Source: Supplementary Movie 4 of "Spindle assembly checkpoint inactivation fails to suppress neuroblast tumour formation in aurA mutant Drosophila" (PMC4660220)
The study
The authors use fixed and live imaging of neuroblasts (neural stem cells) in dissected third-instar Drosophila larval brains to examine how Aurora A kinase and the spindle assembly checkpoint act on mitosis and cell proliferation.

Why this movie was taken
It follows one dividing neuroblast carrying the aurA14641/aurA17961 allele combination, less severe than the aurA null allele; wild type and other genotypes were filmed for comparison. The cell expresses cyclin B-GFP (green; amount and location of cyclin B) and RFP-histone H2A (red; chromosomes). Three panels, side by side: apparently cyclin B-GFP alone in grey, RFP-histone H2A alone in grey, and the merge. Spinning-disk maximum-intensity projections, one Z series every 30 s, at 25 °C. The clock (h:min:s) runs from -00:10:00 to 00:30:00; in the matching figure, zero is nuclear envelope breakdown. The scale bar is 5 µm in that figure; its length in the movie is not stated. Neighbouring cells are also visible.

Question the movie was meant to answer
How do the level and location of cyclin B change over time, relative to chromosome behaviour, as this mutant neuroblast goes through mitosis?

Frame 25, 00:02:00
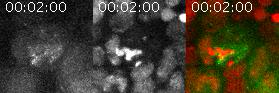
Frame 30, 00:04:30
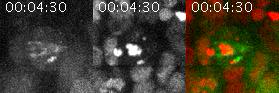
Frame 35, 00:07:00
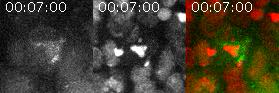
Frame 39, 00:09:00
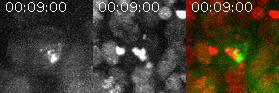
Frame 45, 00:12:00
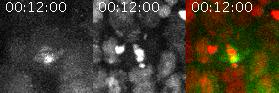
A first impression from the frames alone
A chromosome stays off the plate for about 24 minutes, yet its sisters probably segregate to opposite sides. Frames: a small RFP-H2A piece detaches at 00:01:00, never joins the main mass and swings with its lower tip. At 00:25:30 it is replaced by two faint spots, and at 00:26:30 each spot forms a tail under one anaphase set, with no laggard left. Inference: it was bioriented on peripheral fibres without being in the compact plate, so congression and correct attachment are uncoupled. Its size would also fit a small chromosome, perhaps a fourth-chromosome pair, which can lie apart normally. That would make it less of a mutant defect.

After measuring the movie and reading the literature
A chromosome beside the plate still divides normally
In one filmed fly neural stem cell with weakened Aurora A, a small piece of chromosome stayed beside the main chromosome group for about 24 minutes, then appeared to split in two within about 30 seconds of the others, with one half going to each side.

What could not be tested comes first: there is no kinetochore, tubulin or Mad2 signal for this piece, no depth, and no chromosome tag. Biorientation and an effect of the mutation are therefore inference or unknown. The event is seen in 1 of 6 filmed cells.

The pixels support the basic sighting. The piece can be traced to the bottom of this neuroblast's chromosome cluster before envelope breakdown and is detached by 1.0-1.5 min. It was followed to 25:00. The signal between it and the main mass is near background in 31 of 48 frames; in the other 17 it is higher, with near-contact around 10-13 min and at 25:00.

At 25:00 there is one peak; at 25:30 there are two. Over the next 90 s the two spots separate by 2.32, 3.60 and 5.06 um, the main sets by 2.45, 3.71 and 5.28 um. This is what sisters pulled by their own kinetochores would do. Three measurements weaken it: the spots are unequal at first (1496/882), they later sum to more than the piece did, so plate arms may contribute, and the paper already labels 25:00 anaphase, so the piece may split up to 30 s late.

The interpretation needs trimming. In the last 6 of 6 frames before the split the piece is within 0.5 um of the plate's level along the division axis; over 14-25 min it is within 1 um in 16 of 23 frames and 1.0-1.9 um off in 7. It is displaced mainly along the plate. In the usual sense it had congressed by the end, outside the compact mass. The movie does not show congression and attachment uncoupled.

The nearest known case is acentric fragments in fly neuroblasts, which line up at the outer plate edge but separate about 148 s late. A 0-30 s delay argues for a small intact chromosome. Unaligned polar chromosomes in cenp-meta mutants give aneuploid daughters. A fourth-chromosome pair fits the size, but the intensity share (8-14% of a set, inflated by projection) leaves others possible.

By eye, 0 of 5 other movies show a piece detached up to anaphase: 0 of 2 wild type and 0 of 1 of the same genotype; early pieces in aurA mad2 and aurA null cells join. Neither a mutant effect nor ordinary variation is established.

Figure 4b shows this very cell with the piece unmarked at 6:30, 17:30 and 25:00; the text reports delayed congression and accurate segregation. The event is real and fits that conclusion. What remains new is one example of an edge piece splitting almost on time.

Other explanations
1. Arm tip of a chromosome whose kinetochore is in the plate (about 15%). For: valley raised in 17 of 48 frames, including frame 71; tails sum to more than the piece. Against: valley near background in 31 of 48; tails keep pace with the sets rather than trailing inward.
2. Acentric fragment (about 10%). For: in Drosophila neuroblasts acentrics line up at the outer plate edge, apart from the main mass (PMC7886193); the split here may be up to one frame late. Against: those separate on average 148 +/- 44 s after intact chromosomes, here 0-30 s.
3. Chromatin of another cell, or a chromocentre of the nucleus lying beneath (about 4%). For: overlaps that nucleus in projection. Against: traced out of this cell's chromosomes; swings and splits while the nucleus remains (by eye, nucleus not tracked).
4. Piece went wholly to one side and the spots are plate chromatin (about 6%). For: tails unequal in frame 72 (1496/882). Against: 1755/1571 in frame 73 and 1226/1475 in frame 75; no extra body in either set.
Separate question, compatible with the best explanation: an ordinary edge position of a small chromosome, made visible by the long metaphase rather than caused by the mutation; about even odds. WT 0 of 2 and the same genotype 0 of 1 elsewhere cannot decide it.

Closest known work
Nearest: PMC7886193 (opened, keyword passages): acentric X fragments in neuroblasts line up at the outer plate edge, separated from the main mass, then often segregate accurately. Same: edge position and sister separation. Differs: separation about 148 s late; fragments induced by I-CreI.
PMC4660220 (source; opened): delayed congression followed by accurate segregation in aurA neuroblasts; this piece not described.
PMC4058087 (opened, keyword passages): cenp-meta neuroblasts enter anaphase with unaligned polar chromosomes that keep Mad2, giving aneuploid daughters. Differs in polar location and missegregation.
PMC7041678 (search abstract only, not opened): Aurora A promotes congression through KIF4A.
Left as new: one example, in one aurA hypomorphic cell, of an edge piece that splits within about 30 s of the plate instead of late.

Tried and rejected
- Automatic counts of detached components: recover the piece here (48 of 51 frames) but flag more than one component in 11 of 13 WT Movie 1 frames, 42 of 42 Movie 2, 2 of 20 WT Movie 3, 42 of 64 Movie 5 and 46 of 169 Movie 6; noise and neighbours make this unusable as a control in the noisy movies.
- Identity by integrated intensity: main mass 20-36% saturated in nearly all metaphase frames and projected; anaphase sets 1-14% saturated, still projected.
- Cyclin B-GFP on the piece: transient high at frame 30 (103 against cytoplasm 74), but late close to cytoplasm (58 against 53 in frame 65) with the plate about twofold higher; not a readout of attachment, and it neither supports nor excludes a kinetochore.
- Swing with the plate tip as evidence of a physical link: step correlation only 0.28-0.62 by interval.
- First scripts failed on an import.

